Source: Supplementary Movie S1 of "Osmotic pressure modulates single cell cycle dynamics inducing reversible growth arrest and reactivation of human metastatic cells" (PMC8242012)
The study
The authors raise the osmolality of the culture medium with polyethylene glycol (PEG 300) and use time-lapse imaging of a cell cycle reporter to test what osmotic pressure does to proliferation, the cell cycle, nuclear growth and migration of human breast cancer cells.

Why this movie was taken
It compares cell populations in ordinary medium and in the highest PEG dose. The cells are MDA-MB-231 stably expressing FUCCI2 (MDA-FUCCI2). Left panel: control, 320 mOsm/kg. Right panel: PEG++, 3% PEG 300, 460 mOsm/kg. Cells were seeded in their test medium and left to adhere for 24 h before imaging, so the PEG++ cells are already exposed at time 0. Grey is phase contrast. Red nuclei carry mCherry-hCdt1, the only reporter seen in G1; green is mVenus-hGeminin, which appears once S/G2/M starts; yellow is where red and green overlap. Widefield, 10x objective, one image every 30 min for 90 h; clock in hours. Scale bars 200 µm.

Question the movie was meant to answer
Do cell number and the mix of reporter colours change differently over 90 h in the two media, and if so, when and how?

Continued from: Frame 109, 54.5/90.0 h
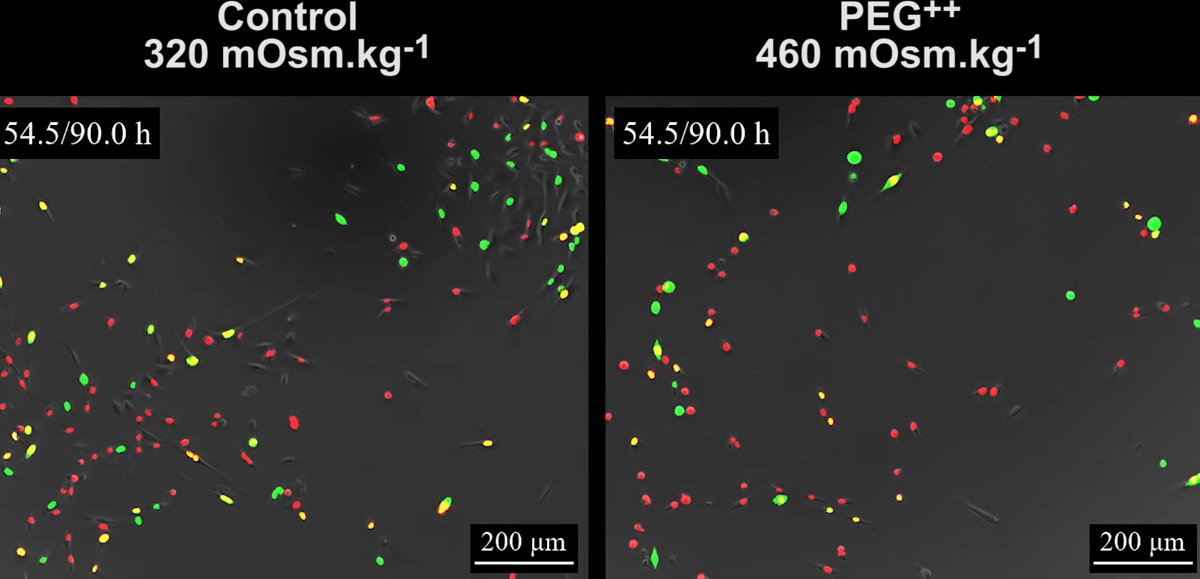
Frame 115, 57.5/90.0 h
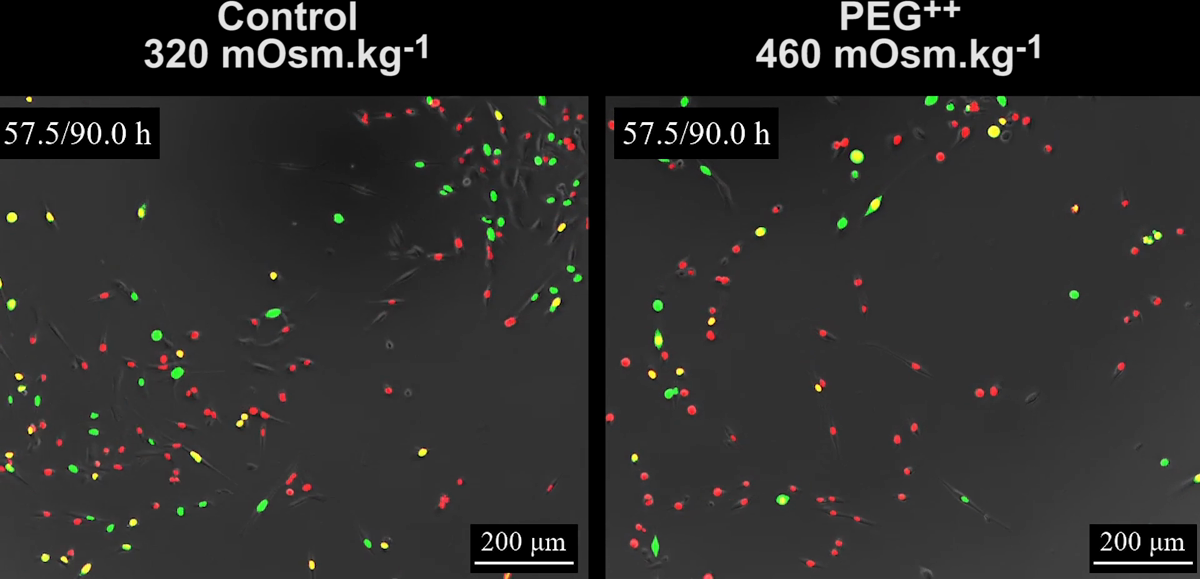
Control cells keep up rapid division. In and beside the left cluster, at least three large double-positive cells round and divide within about 0.5 to 1 h. Two leave hCdt1-only nuclei, while one is a doublet still holding both reporters at 57.5 h. A geminin-only cell rounds at 56 h, is a geminin-positive doublet at 56.5 h and an unlabelled pair by 57 h. Daughters' visibility thus partly follows the mother's hCdt1 level, which revives my inheritance idea as a tendency.

In PEG++, several double-positive nuclei in the lower row become hCdt1-only by 57.5 h without rounding, so lingering geminin there was probably being cleared slowly, not signalling S-phase entry. Of the three round cells, the upper one regains visible hCdt1 while still round and undivided after more than 4 h; arrested mitosis or poor spreading in S/G2 could explain it. Another loses geminin by 57 h, with hCdt1-only nuclei nearby, probably daughters. The third breaks into several positive bodies from 55 h: abnormal division, fragmentation or overlapping neighbours. The upper-left cell that gained geminin at 47.5 h is still positive and undivided. The isolated cell, hCdt1-only since 0 h, now shows weak geminin. Much of the left column stays hCdt1-only.

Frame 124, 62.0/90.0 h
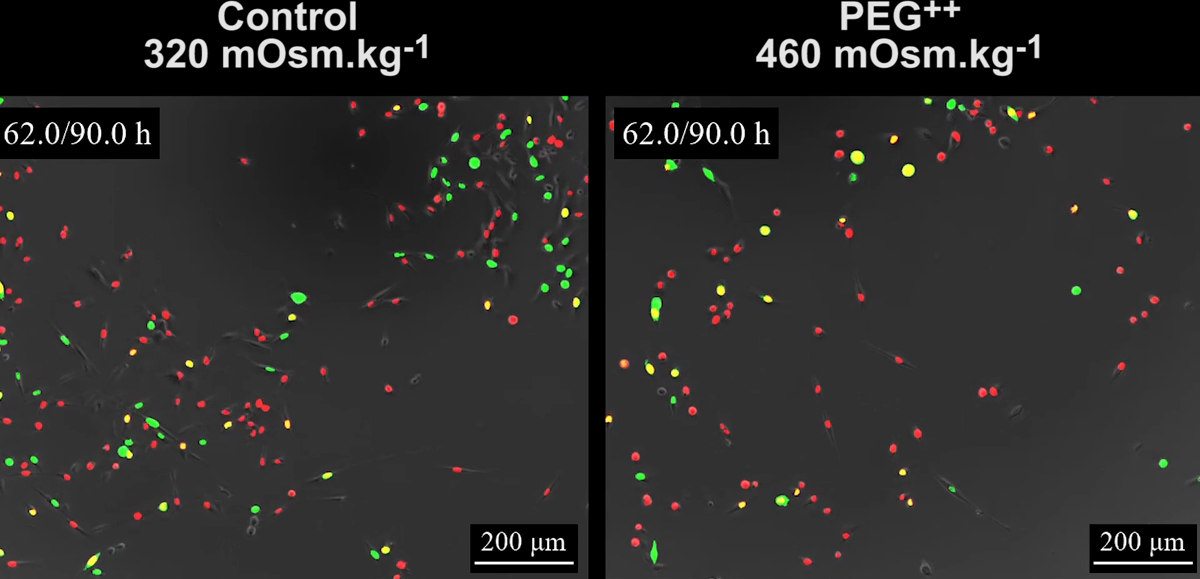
Control cells keep dividing quickly. In the left cluster, a large spread geminin-positive cell is round by 60.5 h and has become an unlabelled doublet by 61.5 h, and another at the lower edge does the same. A round double-positive cell leaves hCdt1-only bodies over the same hour, again fitting inheritance of hCdt1 as a tendency.

PEG++ cells are slower but still enter mitosis. Beneath the upper group, a geminin-positive cell rounds by 58.5 h and loses geminin only between 60.5 and 61.5 h. Its spindle-shaped double-positive neighbour is round by 59.5 h and has not divided by 62 h, possibly a delayed mitosis. The older round cell beside it also persists.

G1 exit continues too: several hCdt1-only PEG++ cells, in the lower row, lower right and left margin, gain geminin, so many long G1 phases are delays, not permanent arrest. The separate pair still stays hCdt1-only. One central double-positive PEG++ cell crawls roughly 200 µm, so hyperosmolality does not immobilise every cell.

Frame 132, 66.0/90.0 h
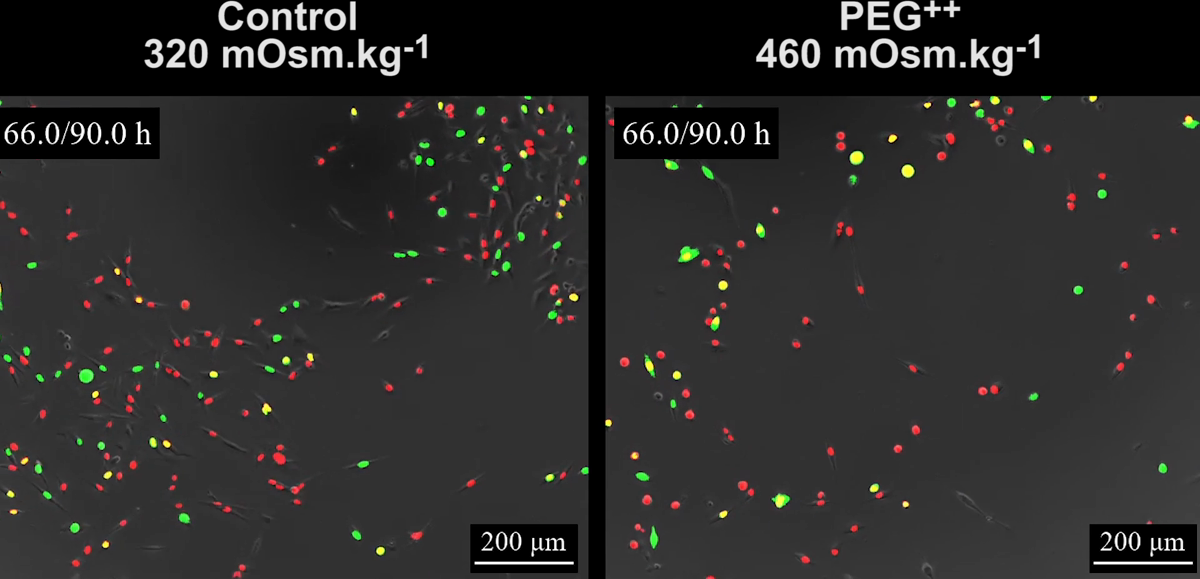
Control cells keep converting S/G2/M into rapid divisions. The large geminin-positive cell between the clusters rounds at 62.5 h and leaves unlabelled cells by 63.5 h. At the left cluster's lower edge, a round cell seen at 63.5 h becomes an unlabelled doublet by 64.5 h, and higher up another geminin-positive cell does so by 66 h. Control cells also string out across the gap between clusters, so births and migration together fill the field, at about 170 labelled nuclei against 90 to 95 in PEG++.

In PEG++, both large round double-positive cells stay undivided, one round for at least 6.5 h and the other for about 13 h, so mitotic arrest or poor spreading remains possible. Toward the right margin, a double-positive cell becomes geminin-only by 64 h, consistent with hCdt1 destruction in S phase. An elongated unlabelled cell beside the still hCdt1-only pair gains geminin by 65.5 h, so unlabelled cells are not always newborns. One geminin-positive cell crawls over 100 µm. The lower-row and right-margin cells that have held geminin since about 33 h still do not divide, so the brake acts in S/G2 as well as in G1.

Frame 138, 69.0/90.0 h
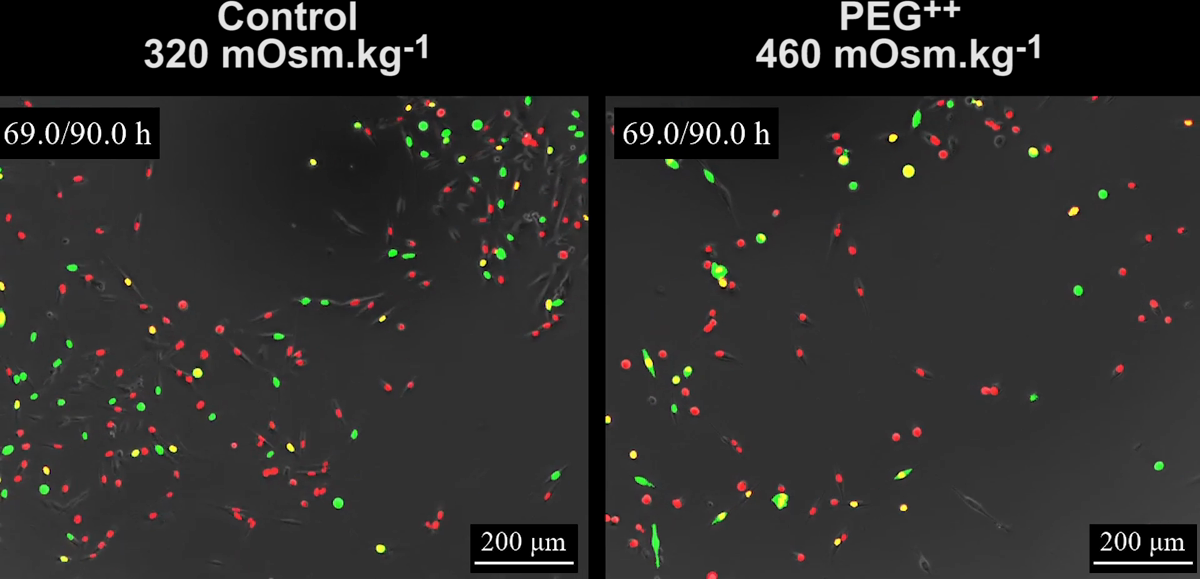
Control cells keep dividing within an hour or two of rounding. In the left cluster, the large round geminin-positive cell loses its signal between 67 and 67.5 h, leaving several unlabelled bodies. A lower round cell is a geminin-positive doublet by 67 h and unlabelled by 67.5 h, as if APC/C finished destroying geminin just after anaphase. A third rounds by 67.5 h and loses geminin by 68.5 h, while a double-positive cell newly rounds.

In PEG++, one of the two persistently round double-positive cells, round since about 53 h, becomes lobed at 68 h. By 69 h it is again one compact double-positive body trailing small fragments, so it leaves the round state without evident daughters: a failed mitosis, fragmentation or respreading is likelier than a late division. Its neighbour stays round. A geminin-positive cell of the left column does not divide either; it crawls down toward the group below. The formerly isolated cell near the right margin shows geminin again from 68.5 h, but its signal has come and gone since about 57 h, so S-phase entry is uncertain. The separate pair remains hCdt1-only, so G1 length still varies widely, and the number gap persists.

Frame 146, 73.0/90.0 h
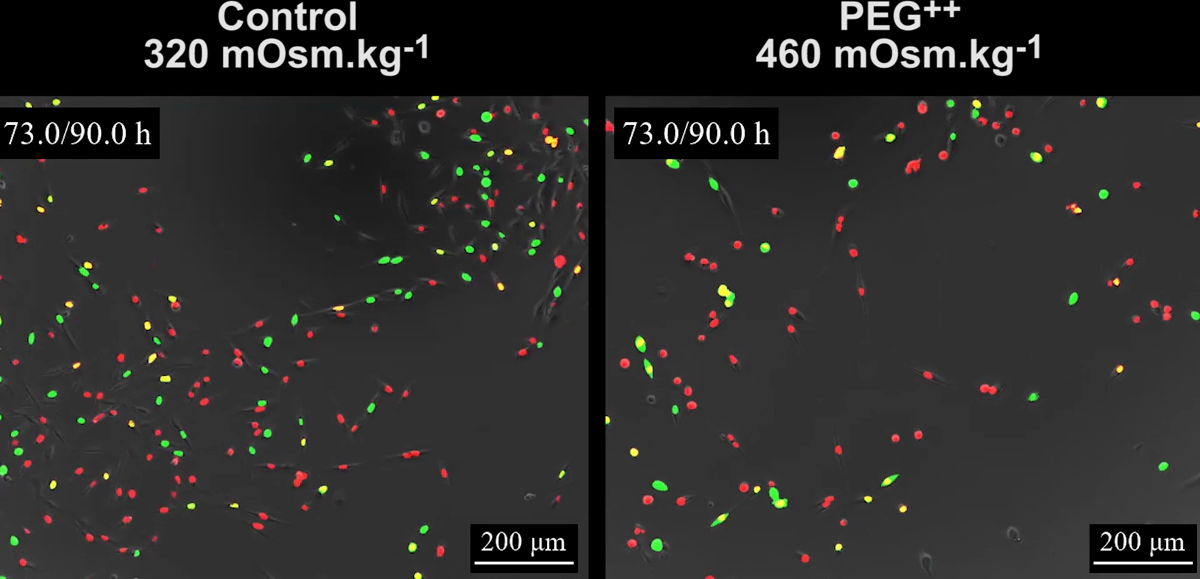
The last of the persistently round PEG++ cells finally leaves its stalled state. It holds both reporters from 59.5 to 71.5 h, becomes irregular by 72 to 72.5 h, and by 73 h is one lobed body carrying only hCdt1. Geminin was therefore destroyed within about 1.5 h, probably by APC/C, but no separate daughters appear, so mitotic slippage or failed cytokinesis fits better than division. Another PEG++ cell, spindle-shaped and geminin-positive for more than 30 h, rounds by 71 h and is still round and geminin-positive 2 h later, probably in mitosis. Toward the right margin, two hCdt1-only cells gain geminin, consistent with S-phase entry, while the separate pair still does not.

Control cells keep dividing, mostly quickly: in the left cluster, several rounded geminin-positive cells lose the signal within about an hour. One takes longer, staying round from about 67.5 to 70.5 h before it is an unlabelled doublet at 71 h. Along that cluster's inner edge, hCdt1-only cells become double-positive from about 71 h, probably at G1/S, so births and G1 exits replenish the cycle together. A continuous strand of cells now bridges the clusters, and the number gap persists.

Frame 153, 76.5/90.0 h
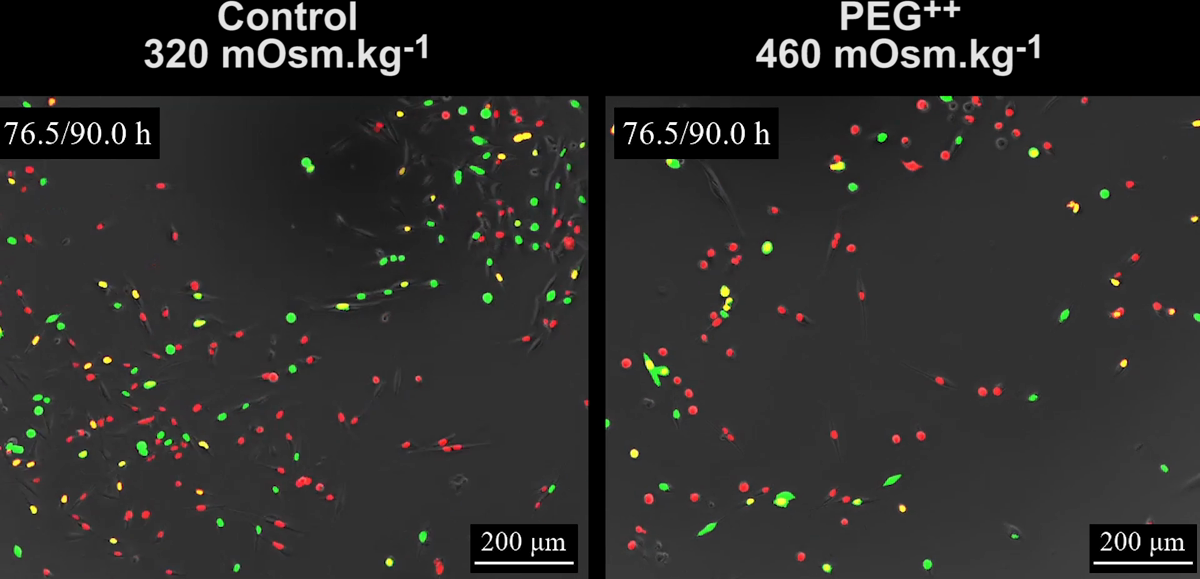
Control cells keep leaving G1 while others finish mitosis. In the left cluster, a geminin-positive cell still spread at 74.5 h is round by 75.5 h and replaced by unlabelled bodies by 76 h. A round double-positive cell at 74 h is a doublet still holding both reporters by 74.5 h, fitting APC/C destroying geminin as daughters separate. Nearby hCdt1-only cells become double-positive, consistent with G1/S, so births are again matched by new S-phase entries.

PEG++ cells complete fewer exits. The large geminin-positive cell below the lower row, round since 71 h, breaks up between 74.5 and 76 h into several unlabelled bodies. With no labelled daughters yet, division and death are both possible. The cell that lost geminin at 73 h remains a single, large, rounded hCdt1-only body, which supports slippage over division. A weakly positive cell in the upper group goes dark by 76 h. Another round cell, above the left column, stays round with both reporters, nearly 30 h after it gained geminin, so it is delayed in S/G2 or mitosis. Toward the right margin, further hCdt1-only cells acquire geminin. The separate pair remains hCdt1-only, and the number gap persists.

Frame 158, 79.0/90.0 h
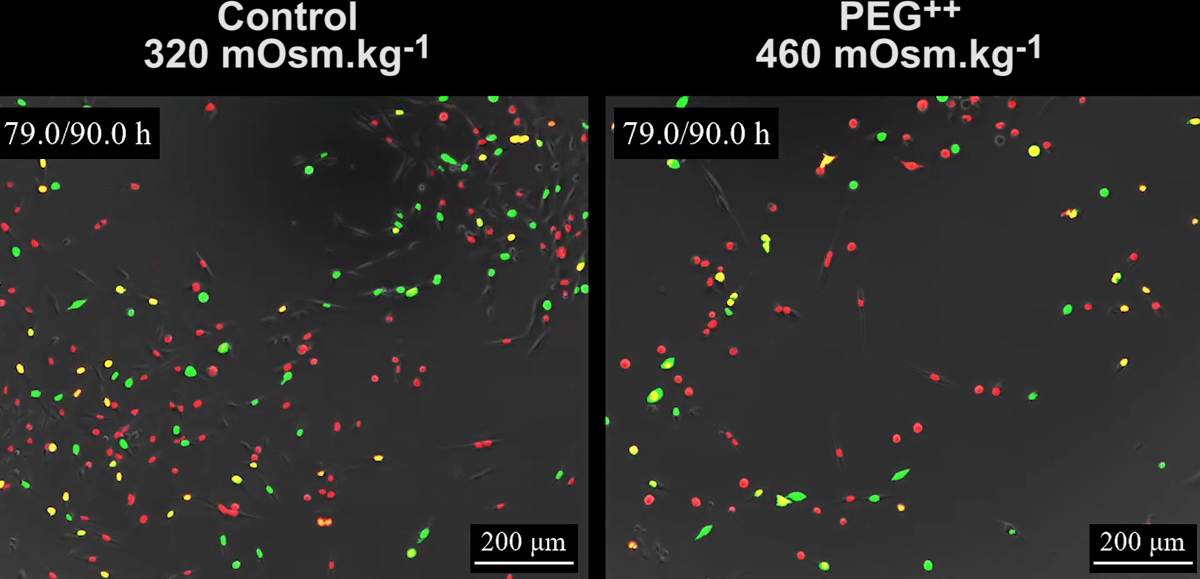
Control cells pass through another burst of mitoses. In the left cluster, several round geminin-positive cells lose the signal between 76.5 and 77.5 h, one after becoming lobed at 77 h, and unlabelled bodies or doublets take their place, fitting APC/C destroying geminin from anaphase. Another is elongated at 77.5 h, round by 78 h and gone from the geminin signal by 78.5 h. A large one stays round from 77.5 to 79 h, so control mitoses are not all equally brief.

In PEG++, the round double-positive cell above the left column stays undivided until 78.5 h, then is a double-positive doublet at 79 h. It had held geminin since 47.5 h, so its S, G2 and M together took about 31 h: delayed division, not permanent arrest, and a delay outside G1. The upper cell that left its long rounding at 68 h is compact and double-positive, then spreads into a star shape from 78 h without clear daughters; slippage, failed cytokinesis or early breakdown are all possible. Another upper cell remains round. The separate pair stays hCdt1-only, and control still has roughly twice as many nuclei.

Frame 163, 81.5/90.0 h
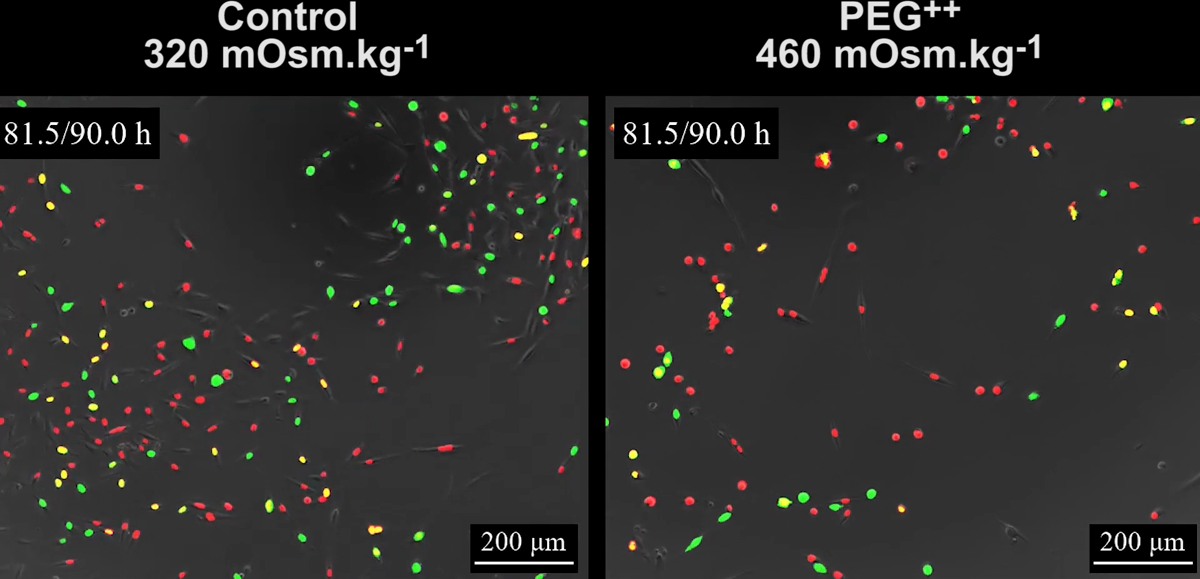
PEG++ exit from S/G2/M is uneven. In the upper group, the round double-positive cell becomes smaller, lobed double-positive bodies from 79.5 h, probably a late division. The star-shaped cell keeps both reporters until 81 h, then is mainly hCdt1-positive by 81.5 h without clear daughters; slippage, failed cytokinesis and fragmentation all fit. The doublet above the left column leaves small bodies still double-positive at 81.5 h, suggesting slow geminin clearance. Nearby, a small rounded cell that had kept geminin for about 27 h loses it between 79.5 and 80 h and leaves one unlabelled round body, not a pair, so death is as likely as mitotic exit. In the lower row, a spindle-shaped geminin-positive cell rounds by about 81 h.

In the left control cluster, a round geminin-positive cell flattens into a bar at 79.5 h, probably anaphase, and is unlabelled by 80 h. Several hCdt1-only neighbours gain geminin, consistent with G1/S. Two large geminin-positive cells there remain undivided. The separate PEG++ pair stays hCdt1-only, and the number gap persists.

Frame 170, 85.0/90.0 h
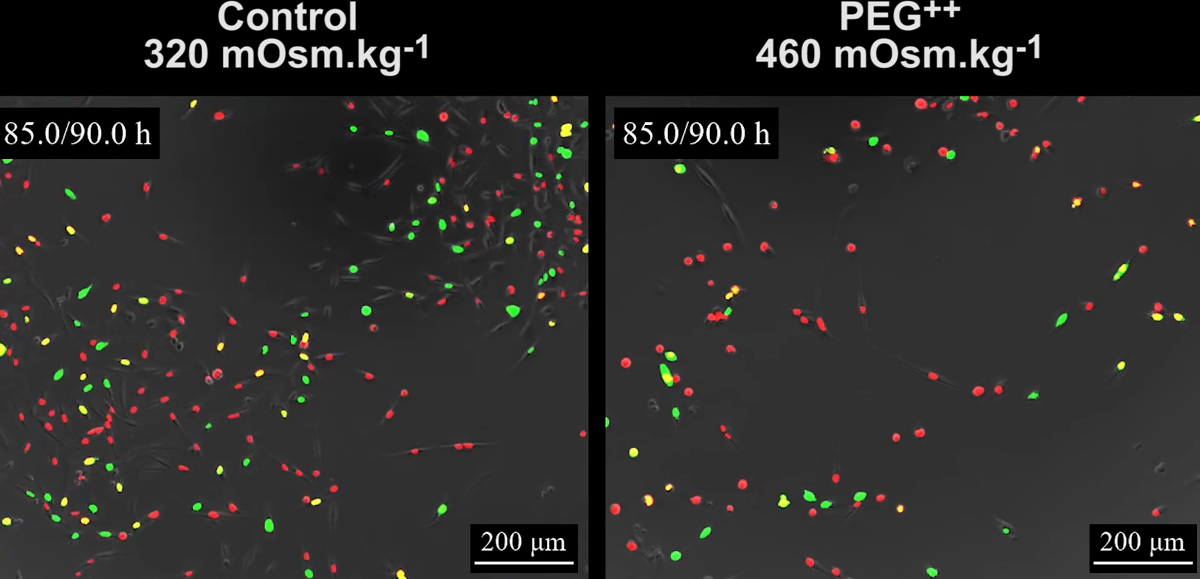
Control cells finish delayed as well as quick mitoses. In the left cluster, one of the two large geminin-positive cells rounds by 82.5 h and is replaced by unlabelled bodies by 83.5 h. The other stays large and geminin-positive until 84.5 h, then loses the signal by 85 h beside an apparent unlabelled doublet. Both probably divided, so neither was permanently arrested. A round double-positive neighbour loses geminin between 83.5 and 84 h, leaving faint hCdt1-positive bodies.

In PEG++, the small double-positive bodies above the left column become mainly hCdt1-positive only between about 82 and 85 h, supporting slow geminin clearance after a late division. The star-shaped upper cell breaks into several small bodies by 82.5 h, some retaining geminin, so abnormal division or fragmentation now fits best. The single hCdt1-only body left by the cell that lost geminin at 73 h fades by 82 to 83 h to an unlabelled remnant, so that cell probably died. The lower-row cell that rounded at 81 h has respread by 83 h undivided, so its rounding was not a completed mitosis. G1 exit continues: an hCdt1-only cell at the lower left seems to gain geminin by 83.5 h. The separate pair stays hCdt1-only, and the number gap persists.

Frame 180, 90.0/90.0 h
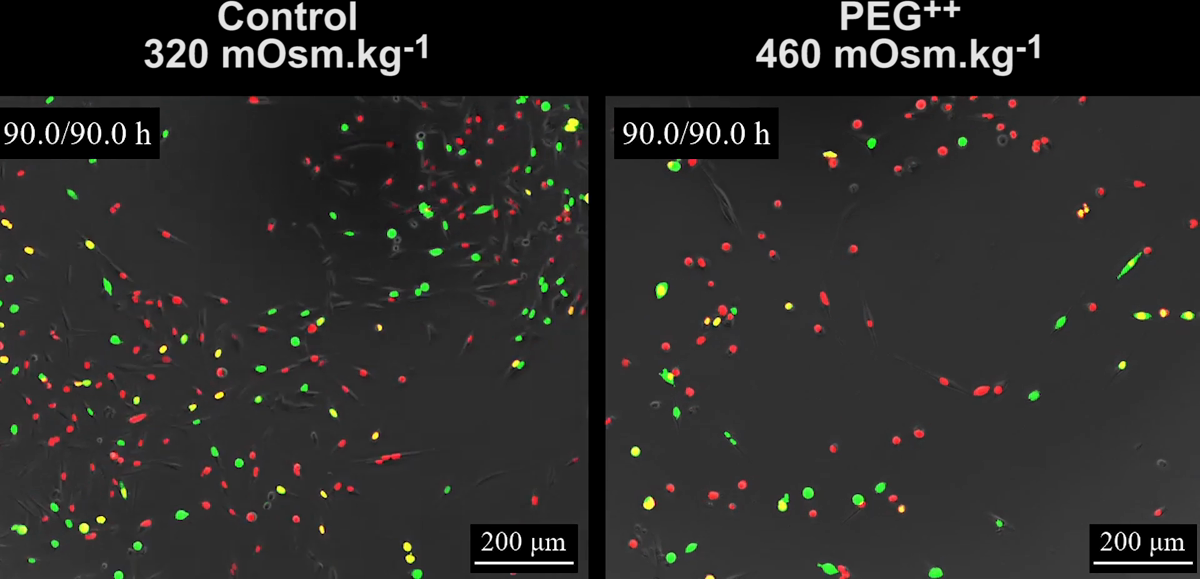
Control cells are still dividing briskly at the end of the movie. The large geminin-positive cell between the clusters rounds and loses its signal between 86.5 and 87.5 h. Another, at the left cluster's lower edge, is round from 88.5 h and has given way by 90 h to unlabelled bodies, probably newborns.

PEG++ cells continue to leave G1. Beside the left column, a small hCdt1-only group becomes double-positive by 86.5 h and geminin-positive by 90 h, consistent with APC/C-Cdh1 inactivation followed by hCdt1 destruction in S phase. A central cell also gains geminin. One double-positive cell crawls about 150 µm, while the separate pair stays hCdt1-only. The lower-row and right-margin cells end still geminin-positive and undivided, after almost 60 h.

Over 90 h, labelled control nuclei increase nearly fourfold, from about 55 to 210, and PEG++ nuclei 1.5-fold, from about 60 to 90. Almost all of the PEG++ gain comes before about 25 h; the gap opens after 30 h. Final reporter mixes differ less, about 55% hCdt1-only in control and 60% in PEG++, because cells are delayed both in G1 and after it. Migration across the field edge and unlabelled newborns limit these counts, and PEG-specific effects cannot be excluded.

